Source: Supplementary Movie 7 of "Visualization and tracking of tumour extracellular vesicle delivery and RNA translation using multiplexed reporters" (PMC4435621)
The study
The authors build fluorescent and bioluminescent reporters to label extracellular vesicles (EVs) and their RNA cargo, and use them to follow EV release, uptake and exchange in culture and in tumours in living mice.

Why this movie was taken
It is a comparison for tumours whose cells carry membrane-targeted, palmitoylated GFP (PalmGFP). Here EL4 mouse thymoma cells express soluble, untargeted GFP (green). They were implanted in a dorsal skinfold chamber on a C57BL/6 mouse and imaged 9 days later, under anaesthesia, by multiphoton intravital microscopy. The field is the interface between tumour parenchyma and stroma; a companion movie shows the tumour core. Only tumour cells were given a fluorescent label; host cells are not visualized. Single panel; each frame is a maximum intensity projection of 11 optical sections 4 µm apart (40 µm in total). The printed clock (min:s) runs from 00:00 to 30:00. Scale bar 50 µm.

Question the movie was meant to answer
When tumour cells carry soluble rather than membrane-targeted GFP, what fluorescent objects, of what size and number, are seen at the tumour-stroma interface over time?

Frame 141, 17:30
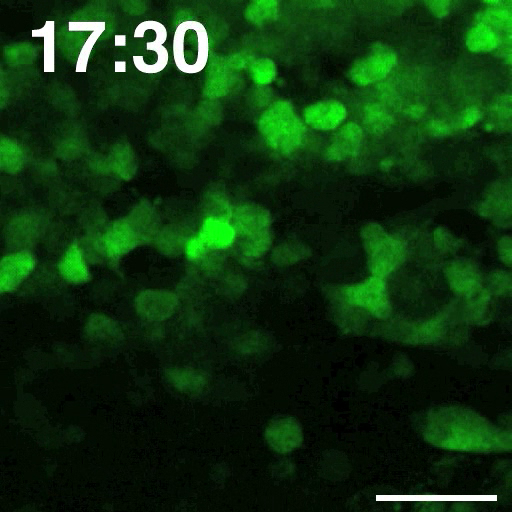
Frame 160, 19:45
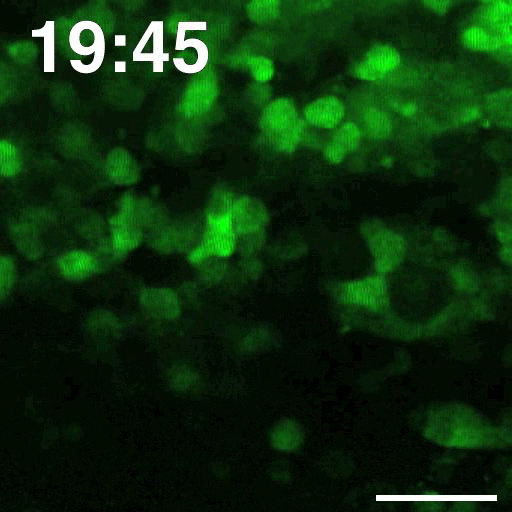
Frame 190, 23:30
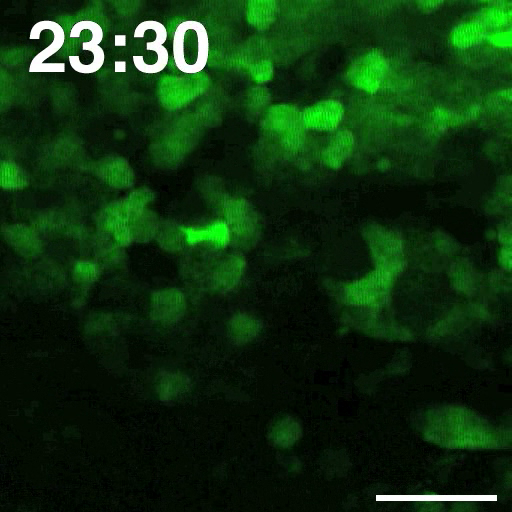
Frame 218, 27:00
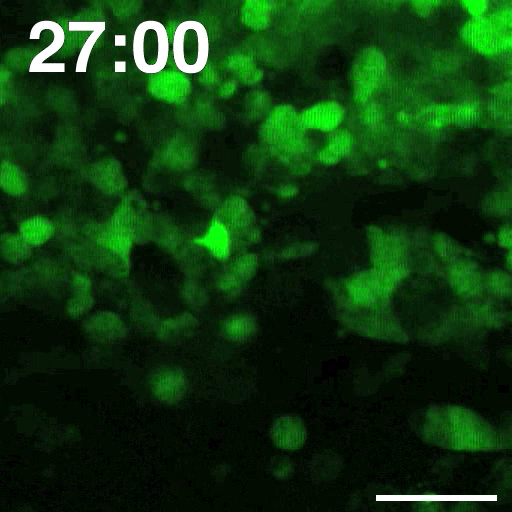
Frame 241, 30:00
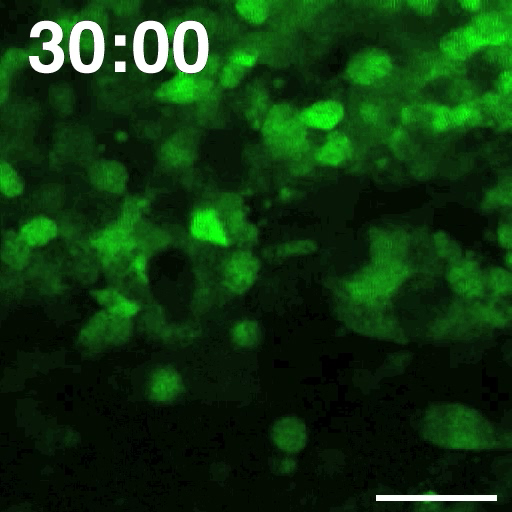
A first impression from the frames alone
An unlabelled space elongates quickly and a round tumour cell becomes a crescent lining it. Seen: at 23:00-23:30 the space is wider than tall, roughly 22 by 17 µm, with a rounded cell below it. By 24:45-25:30 it reaches about 30 µm along the axis toward the stroma. The cell then sits several µm farther out and looks like a curved strip along the smooth rim; the shape holds to 30:00. Inference: something unlabelled may be occupying and pushing out this space, such as a host phagocyte, an unlabelled tumour cell or a dilating vessel, and tumour cells are moulded around it. The smooth convex outline fits a filled object better than a gap left by departing cells. The notes gave the end size but not the rapid step or the coupled cell deformation. A focal shift that replaces the round cell with a deeper one is the main alternative.

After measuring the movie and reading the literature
A tumour cell slides aside; dark space lengthens
In a mouse tumour where only cancer cells glow, one cancer cell moved several micrometres away from a dark space in about a minute and then flattened along its edge, but the movie cannot show whether something unseen pushed it or it moved by itself.

The cause of this event cannot be tested here: separate z-sections and a label for host cells or vessels are missing. What is seen is one event, in one cell beside one dark space, in one movie.

The first reader's observation holds up. Only tumour cells glow, and a dark region at the stromal edge is present by about 7 minutes. At 23:00-23:30 it is about 24 by 17 µm, with a rounded tumour cell below it. By 25:15 it is about 30 by 18 µm, and its area has grown from about 315 to 400-480 µm². Drift is at most half a pixel to 26 minutes and no frame jump coincides.

The cell can be followed as one body with a bright edge spot. It first moves outward at an unchanged thickness of about 13 µm; its centre moves 4.5 µm between 24:45 and 25:15. It then thins to about 8 µm by 27:00. This makes replacement by a deeper cell unlikely. One detail needs correcting: the cell becomes an oblong or bean, and the long crescent is a rim of at least two cells.

Two measurements favour pushing. The near edge advances 11.6 µm but the far edge only 6.2 µm, and the final outline is smooth. Three measurements speak against one expanding body. The darkest core does not enlarge. The new area is where the cell had been. At 24:00-24:15 the space joins a gap on the left at every threshold tried, before a strand and a neighbour close it; at other minutes this depends on threshold. The grey-level argument is weak, because the compressed file has few dark levels.

The event is strong but not unique in scale. By area darkened in two minutes it ranks third of 26 sites in this movie, and 6 of 26 reach 60 µm²; by texture change only 7 of 4,607 tile-times are lower. I therefore favour tumour cells rearranging beside an unlabelled region, at about even odds, with pushing by an unlabelled cell next.

The other movies do not repeat it as far as tested: 0 of 8 large openings in Movie 6 and 0 of 2 in Movie 2, but 19 of 85 in Movie 3, in loose tissue and not inspected individually. Lasting dark bodies lined by tumour cells occur on the right here and in Movie 2, without the rapid step. The paper does not mention the event, and Supplementary Figures 6-9 show other experiments. The nearest paper opened, PMC8341626, shows that dark forms can be unlabelled cells. This adds a single, unexplained episode.

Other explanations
1. Unlabelled host cell or GFP-negative tumour cell advances and moulds the tumour cell: about 30%. For: translate-then-flatten order, smooth rim, rounded dark bodies lined by tumour cells on the right here (about 26 µm) and in Movie 2. Against: dark core neither grows nor travels with the front, side open at 24.0-24.25 min. Untested: no host label.
2. Vessel or other lumen widening: about 10%. For: dark through a 40 µm projection. Against: final width hardly changes, one-sided, no tubular continuation seen. Untested: no dextran.
3. Focus change replacing one cell by another: about 5%. For: several stromal cells brighten slowly after 22 min, so some axial or gain change exists. Against: 40 µm projection, no jump, continuous object with the same edge spot. Z-sections not available.
4. Compression or thresholding alone: about 5% for the event; it does contribute to the crescent outline and the two dark levels.

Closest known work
PMC8341626 (opened) is the nearest: unlabelled cells appear as dark forms and their motility is followed. Same: a dark form can be an unlabelled cell. Differs: dye-filled interstitium of bone marrow and lymph node; the passages read do not show a labelled tumour cell displaced and flattened beside a dark form. What is left is that one episode, cause unknown. PMC6423744 (opened by keyword only): lymphocyte motility in tumours; no match for EL4, thymoma or unlabelled cells. PMC9913970 (listing only, not opened): T-cell migration in labelled tumours in skinfold chambers. PMC4435621 (source, opened). Ten title-and-abstract searches gave no paper describing the event, which is weak evidence of absence; deformability and motility of lymphoid cells are established knowledge.

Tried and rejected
Sample shift (at most 0.5 px to 26 min) and focus jump: rejected. 'The whole dark space inflates': not supported, the darkest core does not grow. Two grey zones as proof of two depths: abandoned after the quantisation check. Strongly crescentic single cell: weakened. My first claim that similar openings occur 'dozens of times' counted repeats; distinct sites are 26, of which 6 reach 60 µm². My first claim that Movies 2 and 3 were not usable was replaced by the matched-quantile run. Aside: the last two frames of Movie 3 resemble its first (correlation 0.945-0.947, about 0.50 at three frames from the end), so they were left out.

